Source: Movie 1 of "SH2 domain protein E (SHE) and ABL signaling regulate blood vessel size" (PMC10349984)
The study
The authors make zebrafish carrying loss-of-function mutations in she, a gene expressed in vascular endothelium, and test what She and Abl kinase signalling do in blood vessel formation.

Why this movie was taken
It is one of a pair of movies of the tail region at 4 days post-fertilization, one of wild-type siblings and one of she mutants, both from an incross of she ci26 heterozygous adults. This file is most likely the wild-type sibling; that is inferred from file order and the frames, as no label confirms it, so the mutant cannot be fully excluded. Imaging is confocal. Green is kdrl:GFP, a vascular endothelial reporter; red is gata1:dsRed, which marks blood cells of the red cell lineage. Single panel, 240 frames; frame interval, scale and orientation are not given, and no clock or scale bar is visible in the frames supplied.

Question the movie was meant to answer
What is the state of blood flow in the tail vessels of this embryo at this stage?

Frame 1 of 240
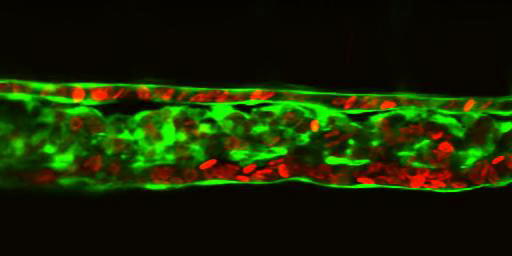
The zebrafish tail circulates blood through a loop: the caudal artery carries it toward the tail tip, and the caudal vein and its plexus return it to the heart. Here kdrl:GFP endothelium outlines a narrow, straight tube, most likely the artery, running along a much broader venous bed. In that bed the endothelium breaks into short struts and islands, as expected of a plexus of interconnected channels, with a wider channel along its ventral wall. At 4 days this region also serves as the caudal hematopoietic tissue in other work, so some of the dim, rounded gata1:dsRed cells between the struts may be resident erythroid cells rather than passengers.

She is an SH2-domain adaptor expressed in endothelium, and the experiment asks whether these vessels form open lumens and carry flow. No label gives the genotype. This artery is only about one-eighth as wide as the spacing between segmental-vessel roots, against about one-sixth in the companion movie, and this is the second of the two files, so it is more likely the she mutant than the wild-type sibling.

Both vessels are open and populated: red-lineage cells lie in a row along the artery between two continuous walls, and they crowd the ventral venous channel. Many are elongated, consistent with flattened erythrocytes seen edge-on or smeared by motion during scanning. An open, filled lumen makes perfusion likely, but one frame cannot separate flowing from stalled blood; displacement of these cells must decide that.

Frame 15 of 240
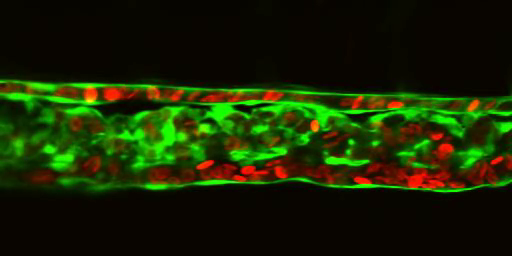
Blood is moving through the loop, slowly in this stretch. Along the artery, red-lineage cells advance together in single file, keeping their order; the upstream ones travel roughly a cell length, in small, even steps with no obvious beat. Several cells in the ventral channel drift a shorter distance the opposite way. These opposing movements support the artery and vein assignments: blood driven toward the tail tip, then returning to the heart.

Arterial cells farther downstream advance less, so the file is packing closer together. Probably they meet resistance ahead, or plasma leaves the artery between them; a slight stretching of the vessel could also contribute. Most cells among the plexus struts stay put, as residents or cells in poorly perfused pockets would.

Elongated cells keep their shapes while moving so little, so motion smear now looks unlikely; flattened cells seen edge-on fit better. Without a frame interval, true speed remains unknown, and this could be one phase of a heartbeat.

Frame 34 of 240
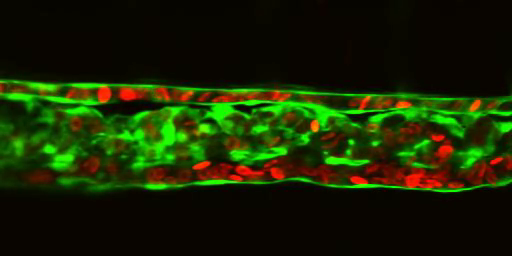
Blood keeps creeping through the loop without reversing, and arterial flow fades through this interval. The leading upstream cells advance about another cell length, but their pace drops by about a quarter by the end. This fits the tail of one pressure pulse recorded quickly, or sluggish flow recorded slowly; no new surge appears yet.

Movement still falls off along the artery: mid-vessel cells travel about half as far and the most downstream barely shift. One upstream cell closes on those ahead and changes from rounded to slanted, as a flexible erythrocyte pressed or turned in a narrow lumen would. Local crowding is therefore continuing, though its cause remains open; no clear widening of the artery is visible.

The large cell that nearly fills the lumen loses its apparent kdrl:GFP overlap as it advances, so that overlap probably came from adjacent endothelium rather than its own expression. Ventral-channel cells continue a small return drift. Just below the tail-side artery, a dimmer red-lineage cell comes out from beneath an endothelial strut and slides headward, so at least one plexus channel carries a cell, while most plexus cells remain in place.

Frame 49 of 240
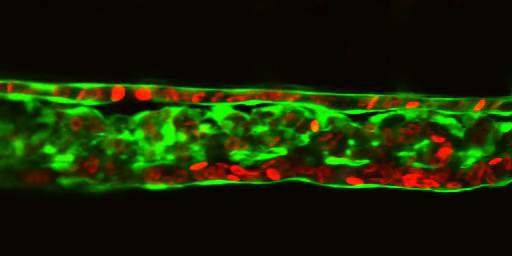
Blood picks up in both limbs of the loop. After a low point near the start of this interval, the upstream red-lineage cells speed up by about half, and ventral-channel cells, although far slower, nearly double their pace at the same time. Another cell enters the artery from upstream. The fading seen just before was therefore a dip, and a shared push on artery and vein fits a heartbeat's pulse arriving in a weakly driven circulation; one rise cannot establish a rhythm.

The most downstream arterial cells now advance visibly, so the file is not blocked ahead, although they still cover only about a third of the upstream distance and the spacing there keeps shrinking. Plasma loss through branches, or small stretching of the wall, could explain this; neither is directly visible.

Ventral-channel cells drift back by only a fraction of a cell length. This is expected where returning blood spreads through a broader venous bed, since the same volume flow moves more slowly through a larger total cross-section. Most plexus cells remain in place, but the cell that came out from beneath the strut keeps sliding headward.

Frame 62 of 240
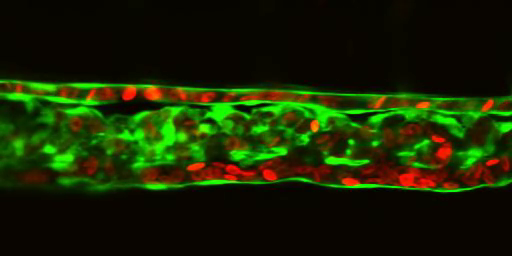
Blood moves through the whole imaged stretch of the artery more uniformly now. Upstream red-lineage cells advance most of a cell length, and the most downstream ones cover roughly two-thirds of that distance or more, up from a third. The recent pickup eases upstream while the tail end catches up, without a pause or reversal. The better match along the vessel weakens my idea of steady plasma loss, which should persist; a pressure change spreading along an elastic vessel, or uneven cell spacing, fits better, though both are guesses. Crowding remains local: one large cell closes on the next.

That leading large cell takes on kdrl:GFP overlap only where it reaches a stationary endothelial haze, again suggesting superimposed wall rather than its own expression.

In the venous bed, ventral cells drift back by about a quarter cell length, and an elongated cell enters from the tail side, direct support for return flow. Most plexus cells still do not move, apart from the one sliding slowly headward below the artery.

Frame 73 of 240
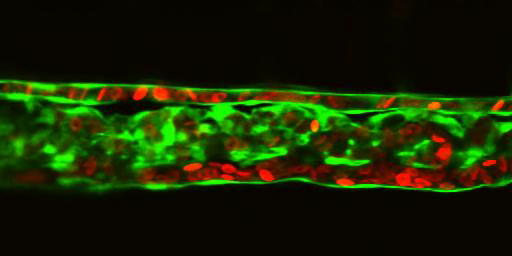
Blood now moves along the whole imaged artery at nearly the same pace, and that pace rises again. Upstream and most downstream red-lineage cells each advance most of a cell length, and two downstream neighbours even draw slightly apart. The earlier lag has therefore gone, which argues further against steady plasma loss or a fixed obstruction. Toward the end of the interval arterial cells run about a quarter faster and ventral-channel cells quicken with them, a second gentle rise in both limbs; nothing pauses or reverses.

Crowding is now a matter of individual cells: the large cell that nearly fills the lumen advances less than its neighbours, and the tilted cell behind continues to close on it. Wall contact probably slows the large cell, since drag is greatest near the endothelium.

In the ventral channel, cells continue returning toward the heart, covering roughly a third to half the arterial distance, as expected in a wider bed. Most strongly labelled plexus cells remain in place, so perfusion stays concentrated in the artery and ventral channel.

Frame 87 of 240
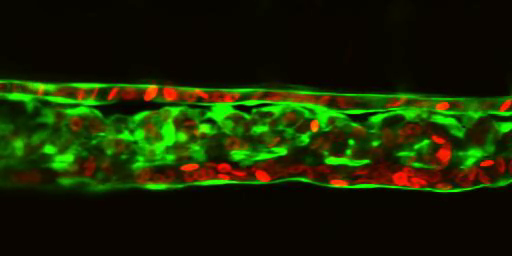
Arterial blood keeps moving toward the tail tip, but it slackens by about a third through this interval, without pausing or reversing. Ventral-channel cells slow as well, so the change again involves both limbs. Upstream red-lineage cells still advance most of a cell length, while the most downstream ones cover about two-thirds to three-quarters of that distance. The modest lag has returned, so the near-equal pace I noted at frame 73 was temporary. Its waxing and waning still argues against a fixed obstruction.

The large cell narrows and tilts as it advances, as a flexible, flattened erythrocyte turning in a confined lumen would. The cell behind draws only slightly closer and gains kdrl:GFP overlap near the dorsal wall, again fitting superimposed endothelium. Farther downstream, a slanted cell fades as it moves, probably rotating or leaving the focal plane.

Ventral-channel cells return toward the heart over roughly a third of the arterial distance; one against the ventral wall moves farther and looks flatter. Most plexus cells stay put, but a large, rounded one near the tail-side end edges ventrally, and the cell below the artery keeps sliding headward.

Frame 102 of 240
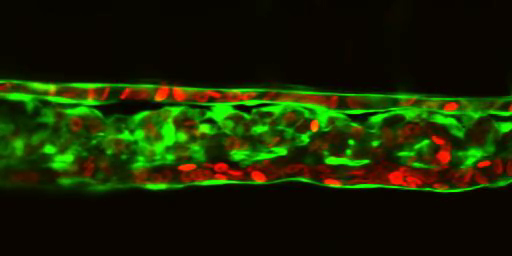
Blood slows to a low point and then surges in both limbs. Near the start of this interval arterial red-lineage cells move at little more than half their end-of-interval pace; by its end the upstream file is quickening sharply, and ventral-channel cells have roughly doubled their speed with it. A shared, repeated rise fits a heartbeat's pulse, damped so far that flow never stops or reverses. Uneven frame timing is a poorer explanation, because the cells near the tail end of the artery gain much less than those upstream.

Overall, upstream cells advance most of a cell length, and the last well-labelled cell covers about three-quarters of that distance. The cell ahead of it reaches the edge of the imaged stretch. The large, lumen-filling cell again lags its neighbours. The tilted cell behind closes on it as it narrows and dims on its leading side, probably turning partly out of focus. Repeated lag fits local wall drag better than obstruction, because cells ahead keep moving.

In the vein, most cells return over about a third of the arterial distance, but one along the ventral wall moves about twice as far. Wall cells normally move slowest, so it probably lies in a faster local stream, perhaps near the inward bend of the endothelium just ahead. Most plexus cells remain in place, but the rounded one near the tail-side end shifts ventrally.

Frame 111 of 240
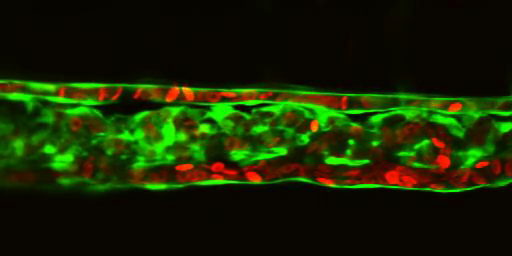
The surge peaks: upstream and mid-vessel red-lineage cells cover most of a cell length in far fewer frames than before, then begin to ease, and ventral-channel cells reach their fastest pace so far at the same moment. In other work each heartbeat gives a peak in aortic cell velocity, and after day 2 the minimum between beats stays above zero [PMC1955438]; a weak version of that pattern fits here. The file does not move as one: the last well-labelled cell covers less than half the upstream distance. The spacing behind it shrinks again; local wall drag, or loss of flow into a branch before that point, could explain it.

The lumen-filling cell is now a slender, tilted profile whose dorsal end overlaps the kdrl:GFP wall, consistent with a flexible erythrocyte turning edge-on. The cell behind closes on it slightly. Just ahead, an elongated cell nearer the vessel axis outpaces the dim, ring-shaped cell below it, as expected if flow is fastest away from the wall.

In the vein, cells along the ventral side return about twice as far as those nearer the plexus, again suggesting a preferred ventral stream. Near the tail-side end, the rounded plexus cell and an elongated one above it move ventrally together during the surge, so a plexus channel there drains toward the ventral channel. Most other plexus cells remain in place.

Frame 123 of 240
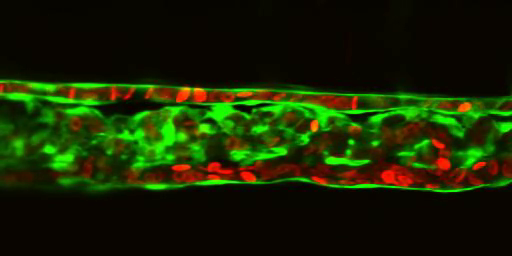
Arterial blood keeps moving toward the tail tip as the surge eases, and the lag near the tail end has largely gone. Upstream red-lineage cells advance most of a cell length at a pace falling back by roughly a sixth, the last well-labelled cell covers nearly as much, and a new cell enters from upstream. Nothing pauses or reverses, and the vein slows too. The earlier lag was temporary rather than a lasting obstruction.

The lumen-filling cell broadens from its slender, tilted profile and pulls slightly ahead of the cell behind. It is probably turning its flat face back into view, and its recovered pace suggests that any wall drag depended on its orientation or position. Just ahead, the elongated cell moves fastest and again outpaces the ring-shaped cell, supporting faster flow away from the wall.

Venous cells return over roughly a quarter to half the arterial distance, most along the ventral side. One near the tail-side end of the vein tilts as it drifts, probably turning in the stream. The two tail-side plexus cells continue ventrally, the rounded lower one farther, so that channel is still draining; the other strongly labelled plexus cells stay put.

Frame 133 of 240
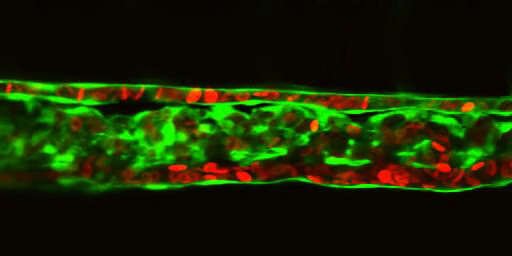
Arterial blood keeps moving toward the tail tip at a middling, fairly steady pace, but the lag near the tail end is back. Mid-vessel red-lineage cells advance most of a cell length, upstream ones slightly less, while the last well-labelled cell covers only about a quarter of the mid-vessel distance. Spacing behind it shrinks, perhaps through temporary wall drag; obstruction cannot be tested without cells farther ahead.

The two large cells that nearly fill the lumen now keep pace with their neighbours, so size alone does not slow a cell. The elongated cell ahead again travels about half as far again.

Venous cells return over roughly a third of the arterial distance. Near the tail-side end, the two plexus cells keep moving ventrally, and the lower one flattens as it reaches the ventral channel, probably turning as the plexus channel empties into the main stream. Flow is therefore not confined to the two main vessels, although most plexus cells still stay put.

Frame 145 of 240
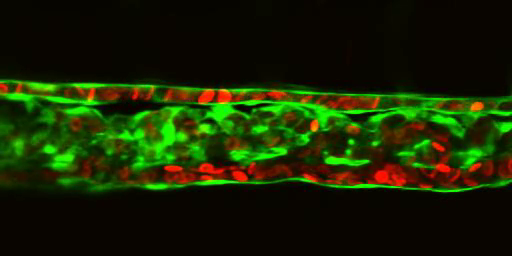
Arterial blood keeps moving toward the tail tip, easing slightly toward the end, and the lag near the tail end has eased again. The last well-labelled red-lineage cell now covers about three-quarters of the mid-vessel distance, up from a quarter, so the slowdown passed without a lasting block. A new cell also enters from upstream. The two large, lumen-filling cells now slightly outpace the slender cells behind them and draw a little apart, further evidence that size alone does not set speed; position within the flow profile probably matters too.

Venous cells return over roughly a third of the arterial distance and slow as they go. One in the mid-ventral channel sharpens into a narrow, bright profile, probably an erythrocyte turning edge-on.

Near the tail-side end, the upper plexus cell that was shifting ventrally has nearly stopped, and the lower one barely drifts now that it lies at the edge of the ventral channel. Drainage there is therefore intermittent: it moved cells during and after the surge and stalls as flow slackens.

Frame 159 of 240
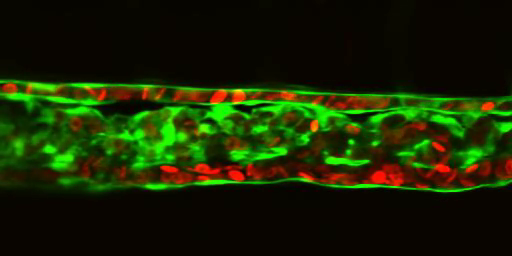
Blood slackens to a low point early in this interval and then picks up again in both limbs. Arterial cells gain roughly a quarter to a third in pace by the end, and ventral-channel cells begin to quicken after a matching low. The lag near the tail end has almost gone: upstream red-lineage cells and the last well-labelled cell advance by similar amounts, most of a cell length, and another cell comes fully into view from upstream. Nothing pauses or reverses.

The front member of the lumen-filling pair moves farthest and draws away from its partner, probably because it sits in a faster part of the flow. Its dorsal edge gains kdrl:GFP overlap as it advances, again fitting superimposed wall. Farther along, a slender cell fades as it moves, probably turning or leaving focus.

Venous cells return over roughly a third of the arterial distance, and one flat-lying cell tilts slightly. Near the tail-side end, the upper of the two plexus cells that had shifted ventrally stays put and the lower one barely drifts, consistent with drainage that works only intermittently.

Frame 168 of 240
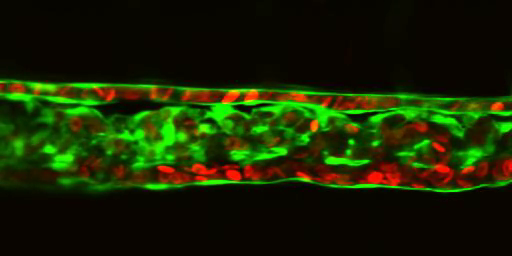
Blood surges again, the strongest rise so far: arterial cells gain about 40 percent in pace, and ventral-channel cells quicken at the same time. The two large red-lineage cells advance most of a cell length in about two-thirds of the frames they needed before, while cells upstream and near the tail end cover roughly two-thirds to three-quarters of that distance. Another cell begins to enter from upstream. A rise shared by both limbs again fits a damped pulse from the heart; flow never stops or reverses.

The front member of the large pair no longer draws away: both now travel together at a nearly constant gap. Its earlier lead was therefore temporary, probably reflecting a brief difference in position or orientation. Both cells become narrower and more tilted as they advance, as flexible erythrocytes turning in a tight lumen would, although a small change in focal plane could look similar.

Ventral-channel cells continue toward the heart over roughly a third of the large pair's distance. Strongly labelled plexus cells stay put or nearly so, so there is no new evidence of drainage through the struts.

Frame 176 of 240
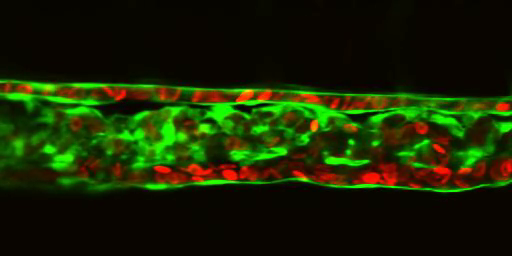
The surge crests and starts to wane: the large pair and the cell in front of it cover most of a cell length in only eight frames, their fastest run yet, and the vein also runs near its fastest. The push is uneven along the file, which stretches behind its middle and packs ahead. Upstream red-lineage cells cover about half to three-quarters of the pair's distance and the last well-labelled cell well under half. The tail-end lag is therefore back, and the leading group is closing on the slender cells ahead. Because the lag has come and gone repeatedly, differing positions in the flow profile, passing wall contact or flow leaving the vessel remain likelier than a fixed block.

Ventral-channel cells return over roughly a quarter to a third of the pair's distance. Near the tail-side end, a dorsal plexus cell changes from a flattened profile to a round ring while barely shifting, probably an erythrocyte turning its face into view. Below it, the two cells that had drained ventrally each edge a little farther. Slight fluid movement there during the surge would explain both.

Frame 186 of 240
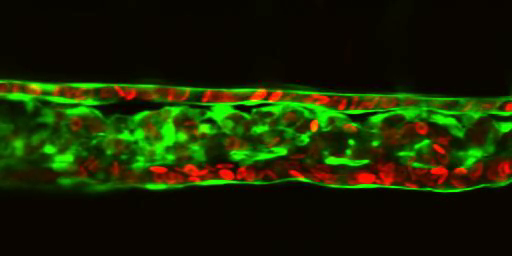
Blood keeps advancing along the artery toward the tail tip, but the surge subsides: arterial cells lose about a third of their pace across this interval and the vein slows as well. Crowding ahead of the large pair continues. These two red-lineage cells move most of a cell length, but the cells in front cover only about two-thirds to three-quarters of that distance, and the last well-labelled cell about half before it begins to leave the imaged stretch. The tail-end lag therefore persists, though flow through it continues.

The gap between the pair, which had been fixed, now narrows slightly: the rear cell outpaces its partner, the opposite of the lead seen at frame 159. This exchange fits cells shifting between faster and slower positions in the flow profile, rather than one being inherently slower. Upstream cells follow at roughly two-thirds to three-quarters of the rear cell's pace.

Ventral-channel cells return toward the heart over about a quarter to a third of the arterial distance. The recently rotated plexus cell stays ring-shaped and in place. The flattened cell that drained earlier now slides headward with the ventral stream.

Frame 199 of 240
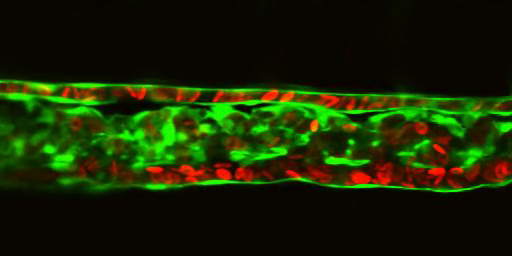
Arterial blood keeps advancing toward the tail tip at a low, fairly even pace between surges, without reversal, and the file behind the large pair is no longer stretching. The pair and the red-lineage cells just upstream advance by similar amounts, most of a cell length. The pair's gap stays essentially constant, so its recent narrowing was brief. The cells immediately ahead still cover about three-quarters of that distance, so crowding persists there. The last well-labelled cell has left the imaged stretch, showing that its slow pace was not an arrest.

Farther upstream, diffuse cells sharpen into narrow, slanted profiles, probably erythrocytes turning edge-on or coming into focus. The front member of the pair gains kdrl:GFP overlap while its partner loses some along its lower edge, again fitting superimposed wall.

Ventral-channel cells return over roughly a quarter to nearly half the arterial distance, and one near the tail-side end comes more fully into view. Most strongly labelled plexus cells stay in place.

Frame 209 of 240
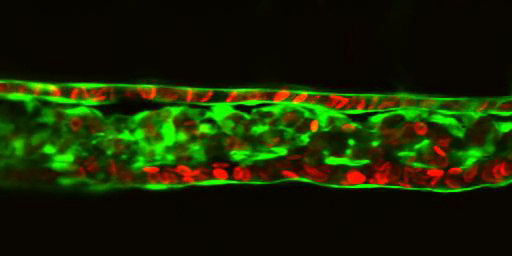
Blood surges again in both limbs, with arterial pace rising by nearly half and then starting to fall. The file travels almost as a unit: the large pair and the red-lineage cells just behind it advance most of a cell length with little change in spacing. The cells immediately ahead nearly keep pace, so the crowding there has largely stopped building. Only the upstream end and the dim cells near the tail end cover less ground. Ventral-channel cells quicken too, and nothing pauses or reverses.

Upstream, a folded, V-shaped profile opens into a rounder cup as it advances. This is probably a flexible erythrocyte turning its face into view or unfolding, though two overlapping cells could look similar. Behind it, another cell sharpens as it leaves a patch of kdrl:GFP haze, again consistent with superimposed wall.

Ventral-channel cells return toward the heart over roughly a quarter to a third of the arterial distance. The ring-shaped plexus cell stays put, while the elongated one below it edges ventrally during the surge. Flow remains concentrated in the two main paths.

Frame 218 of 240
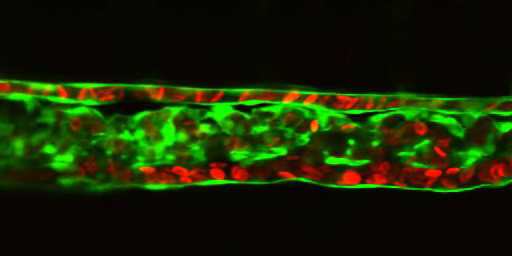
Blood keeps advancing along the artery toward the tail tip as the surge eases, and the file no longer moves quite as a unit. The large pair of red-lineage cells advances most of a cell length at a nearly fixed gap, and the upstream cells behind it keep a similar pace. The V-shaped cluster just ahead covers only about three-quarters of that distance, so mild crowding resumes there. Farthest upstream, cells move less, while another enters the imaged stretch. Nothing reverses.

The upstream cup-shaped profile narrows again to a slanted arc as its rear side dims. This favours one flexible erythrocyte turning in the lumen over lasting unfolding, although a shift out of focus could look similar.

Ventral-channel cells return toward the heart over roughly a quarter to half the arterial distance. Most strongly labelled plexus cells stay put. The endothelial walls show no visible widening or narrowing, so the uneven spacing more probably reflects differences between cells than a change in vessel calibre.

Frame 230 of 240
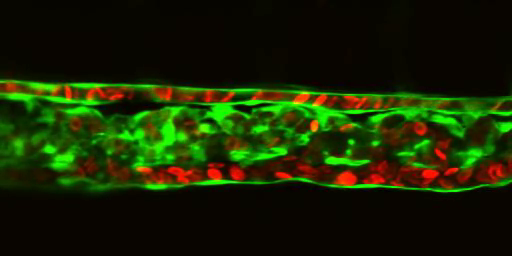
Blood passes through another lull and begins to recover: arterial red-lineage cells slow to roughly half of the peak pace seen in the last surge, then quicken, and the vein follows the same course. Flow never stops or reverses. The large pair and the cells just behind it advance most of a cell length at nearly constant gaps, while the cluster ahead covers about four-fifths of that distance, so mild crowding continues. The cells farthest upstream cover only about half to three-quarters. One there narrows from a slanted profile to an almost upright one, probably a flattened erythrocyte turning as it travels.

Venous cells return toward the heart over roughly a quarter to nearly half the arterial distance, and one near the tail-side end tilts as it drifts. Between the ring-shaped plexus cell and the ventral channel, an elongated cell shifts slightly but progressively ventrally. This supports slow, intermittent drainage through part of the plexus, although the ring-shaped cell and most others stay put, and a passive local displacement could look the same.

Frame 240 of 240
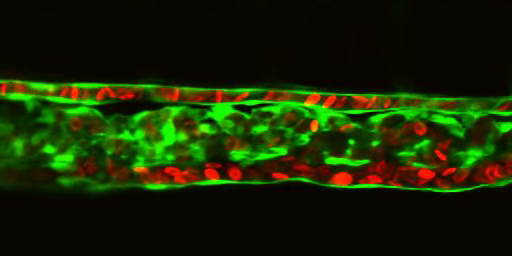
Blood is still circulating through both limbs of the loop as the recording ends, and both quicken once more before the last frames. The large pair of red-lineage cells and most cells just behind it advance along the artery by most of a cell length, and the cluster ahead nearly keeps pace, so crowding has almost stopped building. Another cell enters from upstream. The pair loses some kdrl:GFP overlap as it moves on, again fitting superimposed wall.

Ventral-channel cells return over roughly a third to half that distance. The elongated plexus cell that was shifting ventrally now moves only slightly, so drainage through the struts remains slow and intermittent.

Overall, this tail has open vessels carrying continuous opposing flow, with the artery keeping a steady calibre and no lasting obstruction. Flow rises and falls repeatedly in artery and vein together, most likely a strongly damped heartbeat. Without a frame interval, true speed cannot be given, and perfusion alone does not establish genotype.

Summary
Blood enters the zebrafish tail through a narrow caudal artery and returns through a broader venous bed. kdrl:GFP outlines both vessels, and gata1:dsRed red-lineage cells show the flow. Throughout, arterial cells move toward the tail tip while ventral venous cells move back, without visible reversal. Between frames 1 and 240, a large arterial cell pair crosses nearly half the imaged stretch, while trackable venous cells cover about 30% of that distance. This fits slower flow through a larger cross-section.

Flow is not steady. Artery and vein quicken together, most clearly near frames 43, 69, 107, 169, 206 and 237, with lulls between them, and the mean pace is about a third higher after frame 100. Tail-end arterial cells share these rises poorly, and their lag comes and goes (frames 15–49, 111, 133, 176–186), but nothing is lastingly blocked. Cell profiles tilt and narrow, probably as flexible erythrocytes turn.

Part of the plexus also carries cells. Two tail-side cells move ventrally, mostly between frames 97 and 133; the lower reaches the ventral channel and later drifts headward with it. Another emerges from beneath a strut below the artery by about frame 28 and slides headward about two cell lengths by frame 240.

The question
The tail vessels are open and perfused, but weakly so. Blood moves continuously in opposite directions through artery and vein, and the artery keeps a steady calibre. Frames 1, 73, 133, 186 and 240 show this through the advancing arterial pair and returning venous cells.

In the companion movie, at about the same scale judged by segmental-vessel spacing, the artery is about 40% wider, its cells move about six times farther per frame, and their pace rises about threefold in a sharp pulse every 33 frames. The slower, narrower circulation here, and the file order, make this more likely the she mutant than its sibling. No label confirms it, the speed comparison assumes equal frame rates, and one embryo of each kind cannot show what She does. True speed is unknown.

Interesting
1. The repeated rises recur on average near 33 frames, matching the companion's pulse, but they are irregular and at most about double the pace. In other work, heartbeats appear as peaks in aortic cell velocity, with minima above zero after day 2 [PMC1955438], so this is probably a weak or heavily damped heartbeat. Uneven frame timing alone fits poorly, because cells along the loop change by different factors. Confidence in the rises is high, in the rhythm moderate. Recording heart and tail together with timestamps would test it, and whether the fault lies in the heart, in the vessels upstream or in this narrow artery.

2. Plexus drainage is stepwise, and its largest step coincides with the surge near frame 107. Some channels may be perfused only when pressure rises, or cells may be released from hematopoietic tissue. The movement is certain; its cause is not. Tracking photoconverted cells alongside an injected plasma tracer could separate these.

3. One strongly gata1:dsRed-positive plexus cell keeps its kdrl:GFP overlap and position throughout. It may be adherent, trapped, or erythroid with inherited GFP, but superimposed endothelium is equally plausible. Retention is certain; co-expression is not. High-resolution z-stacks and longer imaging would distinguish these.

